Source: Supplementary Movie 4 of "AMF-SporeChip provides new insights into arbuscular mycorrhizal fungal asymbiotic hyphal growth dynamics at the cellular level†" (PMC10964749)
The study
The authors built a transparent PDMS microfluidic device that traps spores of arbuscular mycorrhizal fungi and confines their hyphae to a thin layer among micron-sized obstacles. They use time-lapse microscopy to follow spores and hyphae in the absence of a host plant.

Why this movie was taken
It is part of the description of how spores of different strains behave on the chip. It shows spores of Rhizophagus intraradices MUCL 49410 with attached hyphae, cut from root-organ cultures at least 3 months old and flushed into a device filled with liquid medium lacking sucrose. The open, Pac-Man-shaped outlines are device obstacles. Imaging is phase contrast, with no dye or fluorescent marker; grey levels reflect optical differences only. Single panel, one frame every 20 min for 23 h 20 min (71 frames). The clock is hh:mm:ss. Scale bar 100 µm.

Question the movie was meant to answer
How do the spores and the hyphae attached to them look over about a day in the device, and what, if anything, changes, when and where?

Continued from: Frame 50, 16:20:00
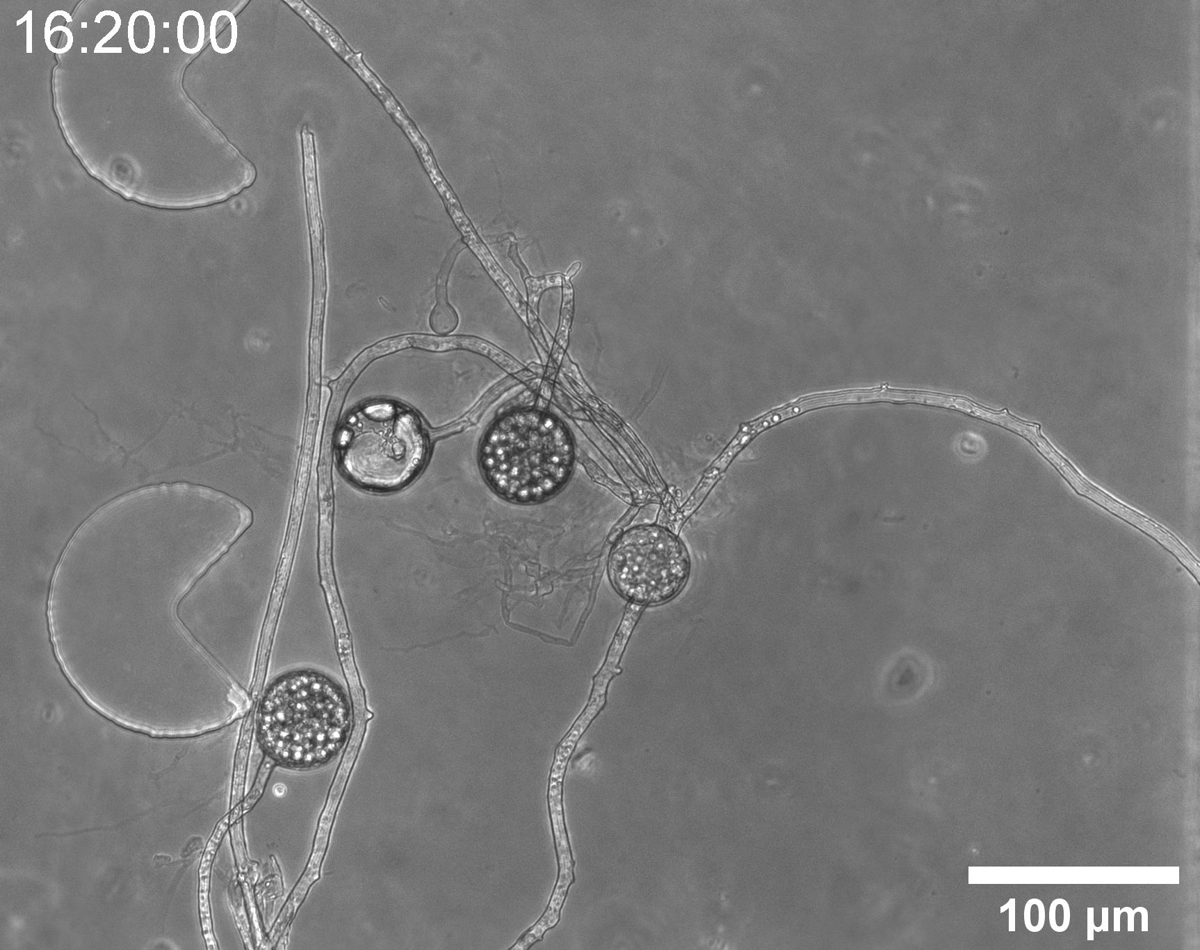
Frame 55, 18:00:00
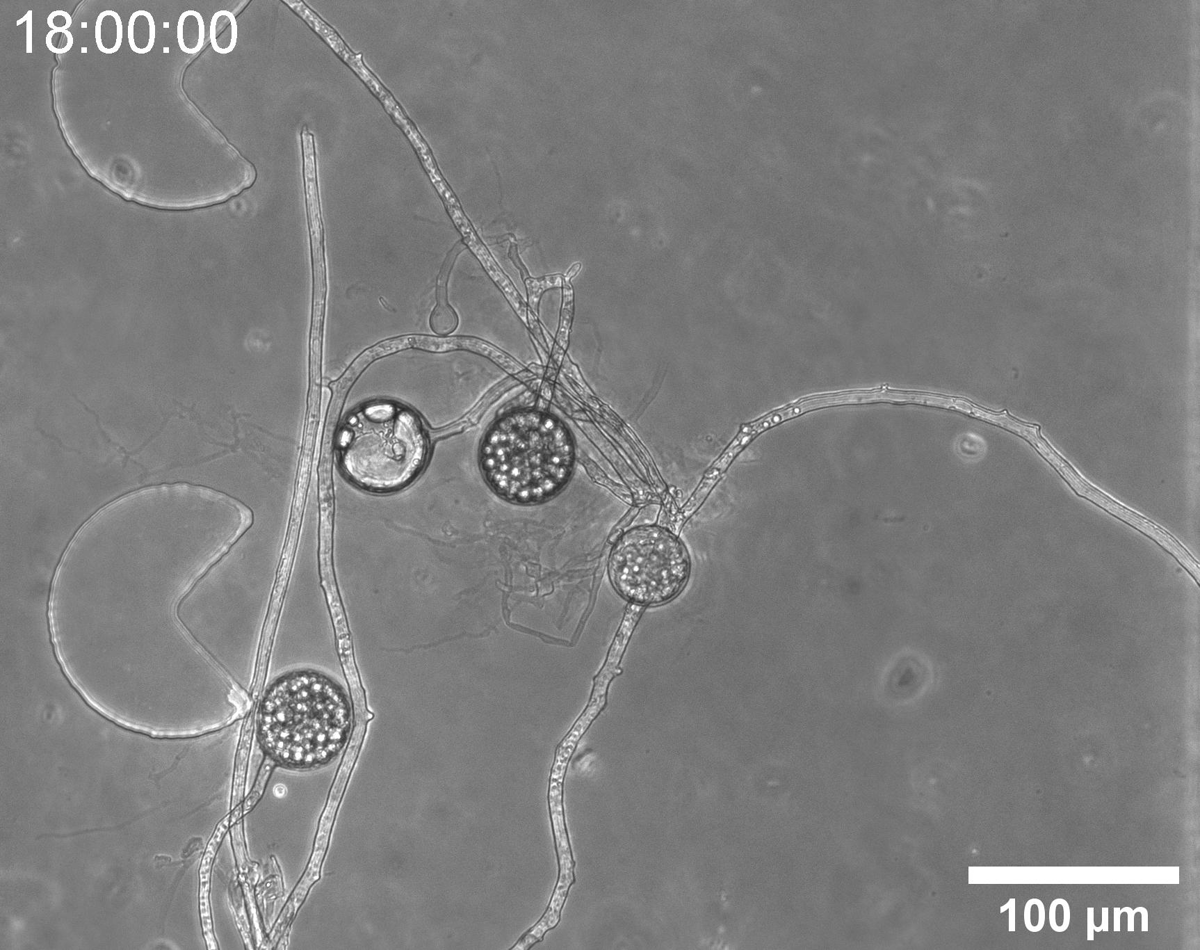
The collapsed spore has settled. Over these 100 minutes its large, presumably lipid body keeps the same curved outline, and the separate masses along the wall neither join it nor break into small droplets. Even the fine knot beside the body holds nearly the same shape, so this displaced material is probably set or trapped rather than streaming cytoplasm. A living spore would be expected to redisperse or rearrange its contents, so the stillness fits death, though it does not prove it.

The body's uneven shape also qualifies my oil reading: free oil would keep rounding up, so leftover membrane, cytoplasm or contact with the wall probably holds it in place.

The spore keeps its size, with no visible leak or germ tube. Neighbouring spores retain discrete globules, and the dark clump in the adjacent hypha changes slightly but stays put, so the collapse does not visibly spread.

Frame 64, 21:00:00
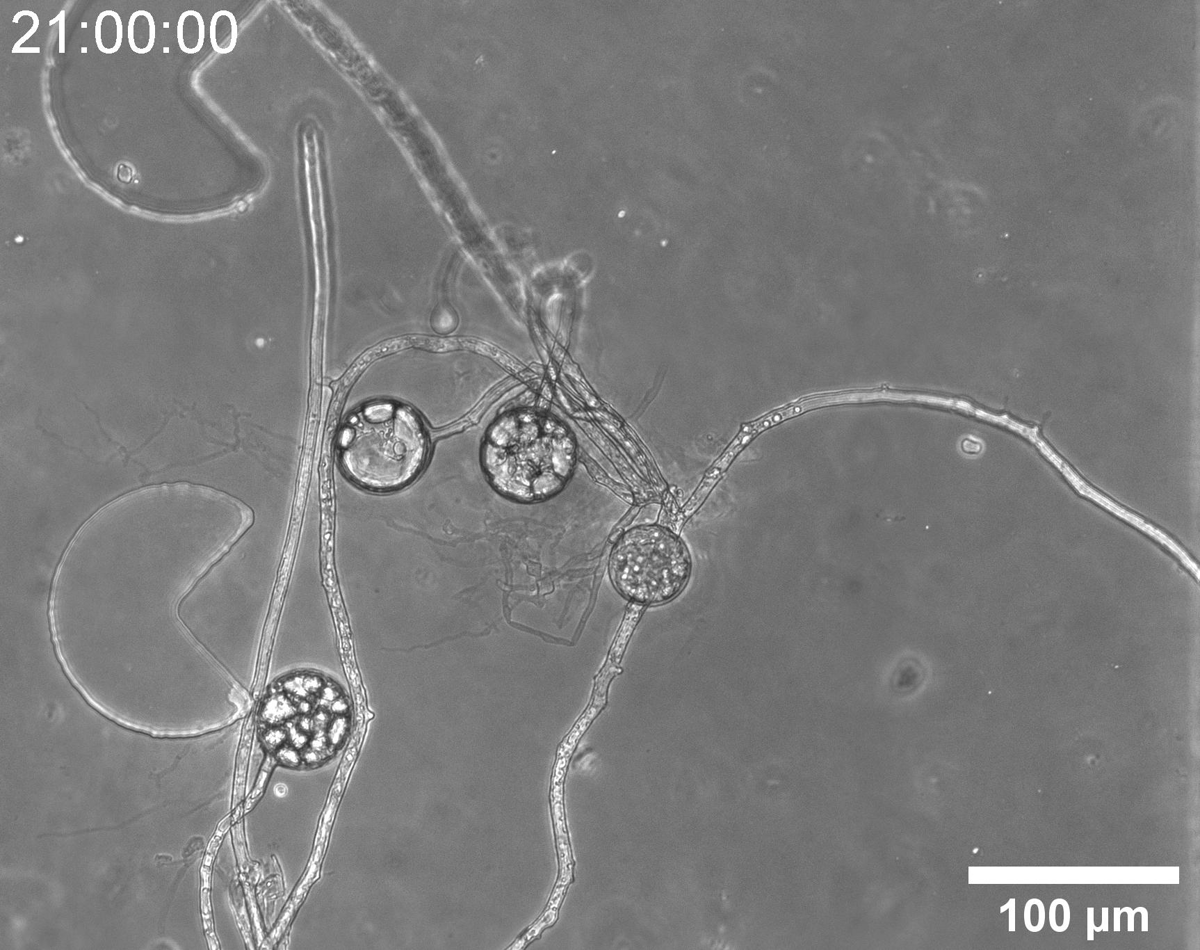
A second part of the mycelium now fails, and its hyphae move before its spores collapse. Between 19:00 and 19:20 contents that had lain almost still all day begin to shift in the upper trunk, in the hypha beside the first spore and in the lower spore's subtending hypha; the hypha below the paler spore follows by 19:40. Refractile droplets crowd the upper trunk by 20:00 and the hypha beside the first spore by 20:20. The arching hypha and the blunt-ended hypha do not join in, so the moving hyphae probably share a cytoplasm from which those two are sealed.

The darker-walled spore keeps its globules until 19:40, then forms coarse clumps by 20:00 and large pale masses by 21:00. The spore by the lower obstacle ejects material much as the first did: a droplet leaves its neck at 19:40, round bodies lie farther along its subtending hypha at 20:00 and a bright slug fills the neck by 20:20. Its globules coarsen from 20:20 and are strongly merged by 21:00. The paler spore keeps its fine contents.

My earlier dismissal of a chip-wide stress was too strong: shared stress or damage spreading through connected cytoplasm both fit. Membrane failure and death remain likely, not proven. No germ tube appears. The upper trunk's blur and the brighter outer arching hypha at 21:00 are a focus change, which came after the collapses began.

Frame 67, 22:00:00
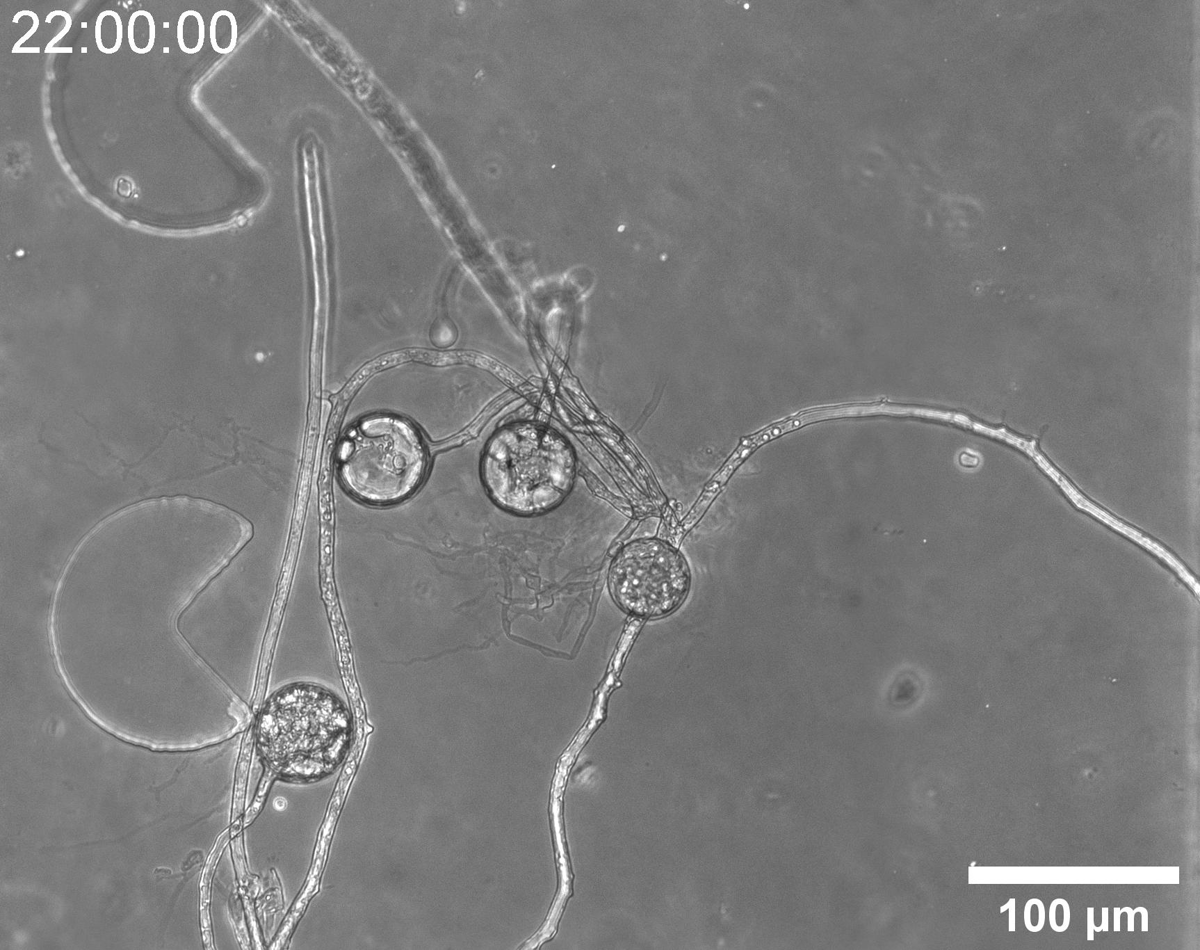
The lower spore now loses its internal order abruptly. It keeps bright masses separated by dark cytoplasm through 21:20, but by 21:40 these give way to an irregular, fine-grained interior that persists at 22:00. The dark partitions have probably failed, letting lipid join while scraps of cytoplasm and membrane become trapped in it; true droplet fragmentation would also look grainy. In the darker-walled spore, pale masses merge progressively along the wall around a central grainy knot, approaching the first spore's collapsed state.

The hypha below the paler spore changes in the same 20 minutes as the lower spore: its granules give way to bright, smooth contents by 21:40. Nearby hyphae keep their sharpness, so this is not mainly focus. Its droplets may have fused or lipid may have entered, and the shared timing hints at a connection to the lower spore outside the field. The hypha beside the first spore, by contrast, has stopped moving its droplets.

The first spore's upper mass joins the main body between 21:40 and 22:00, so my earlier view that it had settled was premature: residual films can evidently hold lipid apart for hours. The paler spore shows no comparable collapse. No spore visibly bursts or germinates, so spreading membrane failure remains likelier than mobilisation for growth.

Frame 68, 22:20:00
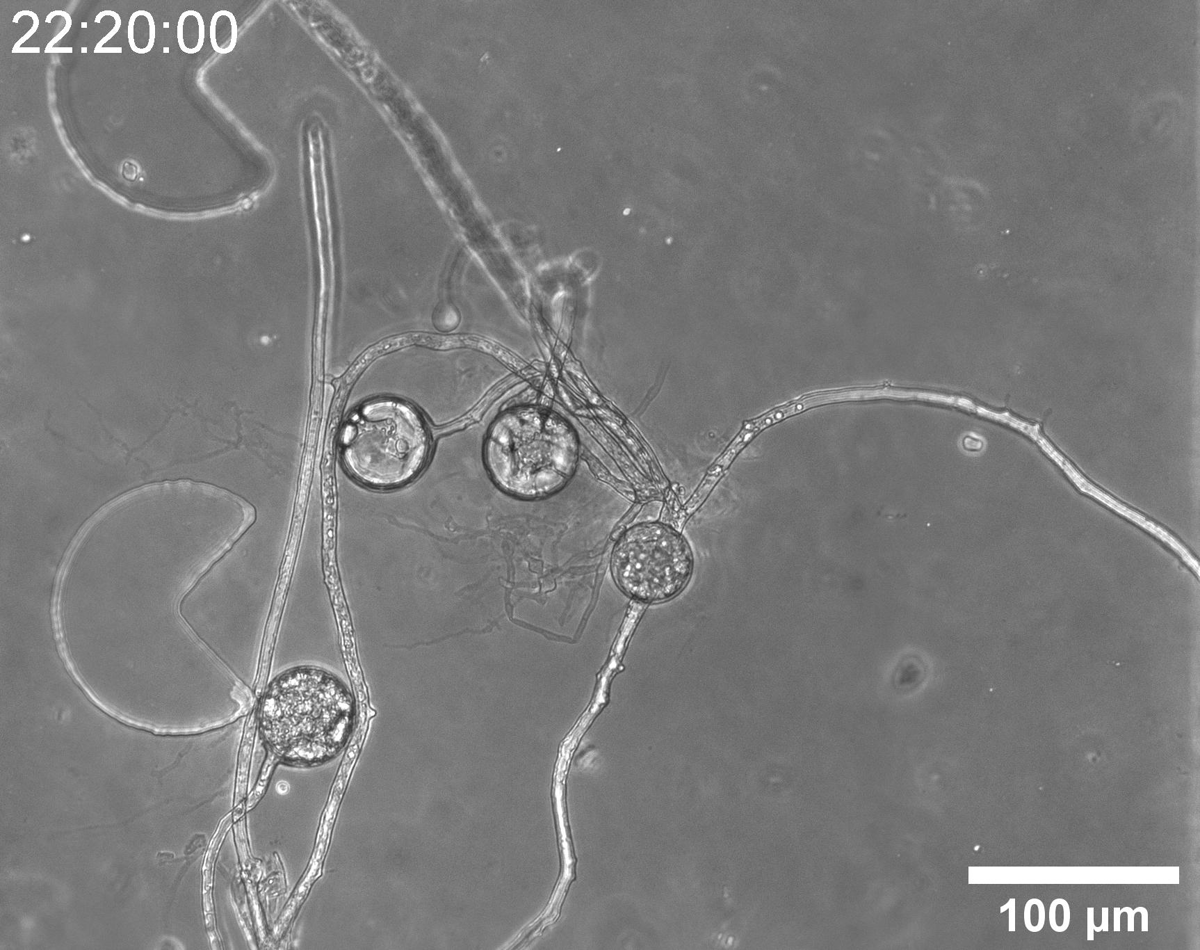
The three collapsed spores mostly hold their new state over these 20 minutes, with no further abrupt fusion. The mycelium moves about 7 µm together with the obstacles, so this is drift of the field, not growth or hyphal bending.

In the first spore, the joined lipid body, the separate masses by the wall and the fine knot keep nearly the same arrangement. Residual membrane or cytoplasm probably still holds the remaining masses apart, although the late merger before 22:00 shows that such barriers can fail after hours. The darker-walled spore keeps its pale masses around the grainy centre, and the lower spore stays finely grained, showing no return to its earlier globules. Droplets along the hypha beside the first spore also largely keep their order, giving no sign of steady transport.

The paler spore retains discrete contents, and no germ tube or regrowth from the cut end appears. This persistence fits irreversible loss of organisation, but does not prove death.

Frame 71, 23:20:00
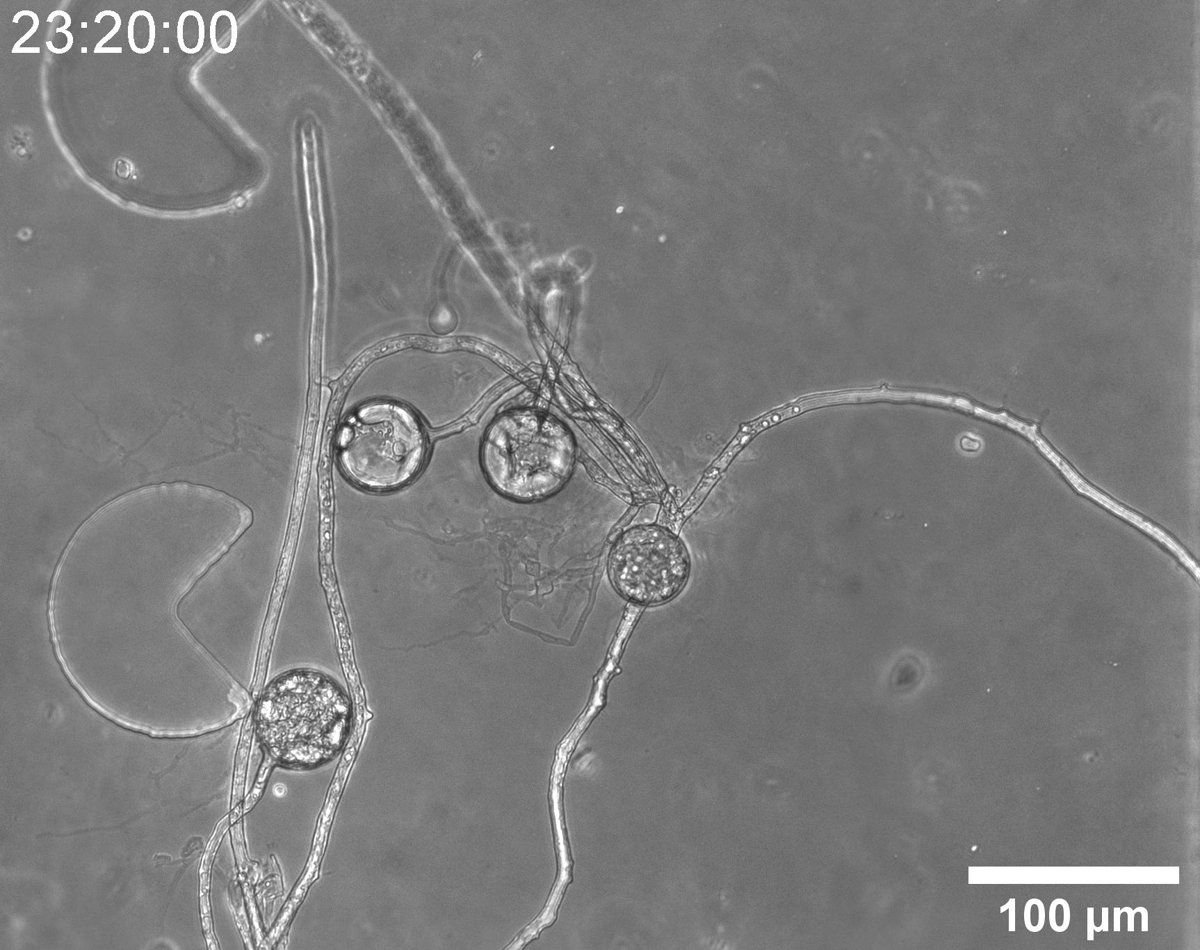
The three collapsed spores stay collapsed through the last hour, and none rebuilds its small droplets. The first spore keeps its curved lipid body, separate wall masses and fine knot in nearly the same arrangement. Its darker-walled neighbour still has pale masses around a grainy centre, with at most slight smoothing of the dark partitions between them, and the lower spore remains finely grained. Droplets in the hypha beside the first spore keep their order too, so its contents are not being carried steadily along.

The paler spore still holds discrete globules, but its fine contents, which kept shifting through the first half-day, have gradually become almost still. It may be failing quietly, or its cytoplasm may simply have stiffened; its survival cannot be judged from this. The cut end does not regrow and no germ tube appears.

Over the day, these spores therefore made no visible growth. Slow flow ran along one hypha for half a day, then the first spore and later the lower one pushed refractile material into their hyphae and, with the darker-walled spore, lost internal order. Flow stopped once each set had collapsed. Failure of pressure, droplet coats and membranes explains this most simply, and these spores probably died. The trigger, whether age, cutting, confinement, medium or imaging, remains unknown without a viability test.

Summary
Each *Rhizophagus* spore stores host-derived carbon, mainly as triacylglycerol, and connects through its subtending hypha to a coenocytic mycelium. With neither root nor sucrose, growth would depend on stored reserves, and none is seen. For the first 11:40 the spores keep discrete globules, presumably lipid droplets, but the arching hypha moves its granules about 60 µm outward, at 3 rising to about 7 µm per hour. That flow quickens by 12:00; at 12:20–13:20 the first spore ejects bright bodies through its subtending hypha into the arching one. Its globules rearrange by 13:40, when the flow stops, and have merged into large masses by 14:00. These fuse and smooth until 16:20, pause, and merge again between 21:40 and 22:00. From about 19:00 contents shift in other, long-still hyphae. The darker-walled spore coarsens by 20:00; the lower spore ejects material at 19:40–20:20, merges its globules by 21:00 and turns grainy by 21:40. The paler spore shows no comparable collapse. All three changed spores keep their walls and near-original size, and none rebuilds its droplets by 23:20. Loss of pressure, droplet coats and membranes, probably with death, explains this most simply; mobilisation of lipid for growth is less likely.

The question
The movie answers what changes, when and where clearly, but only partly explains what the changes mean. Three dense spores with attached hyphae look stable until about 12:00, then collapse in two episodes: one spore by 14:00, two more between about 19:40 and 21:40 (compare 11:40, 14:00, 21:00 and 23:20). In at least the first and the lower spore, refractile contents enter the subtending hypha before the droplets fuse, which agrees with the authors' description of collapsing spores ejecting storage vesicles and cell contents. I see no germ tube, regrowth from the cut end or burst spore. Phase contrast cannot identify lipid or establish death, 20-minute sampling could miss fast streaming, and a focus shift at 21:00 obscures the upper trunk and brightens the outer arching hypha.

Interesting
1. Hyphal contents move before the spores fail: flow quickens in the arching hypha more than an hour before the first spore collapses, and other hyphae stir about 40 minutes before the darker-walled spore coarsens. A pressure drop somewhere in the mycelium could pull contents out of the spores, or failing spores could push them. I am confident of the order, not the cause. Faster imaging with lipid and viability dyes, and deliberately cutting one hypha, would test this.

2. The two episodes involve different hyphae. The arching hypha freezes at 13:40 and takes no part in the second; the hypha beside the first spore stays still through the first and fills with droplets by 20:20; the blunt-ended hypha joins neither. Septa or separate hyphal pieces could confine each failure. The contrast is clear, its cause a guess. Wall staining for septa and tracking labelled lipid would help.

3. The paler spore keeps discrete globules to 23:20 while its fine contents gradually fall still. Lower lipid content or a different age could delay or alter failure, but one spore is weak evidence. Measuring lipid per spore, then following many to collapse or germination, would test it.

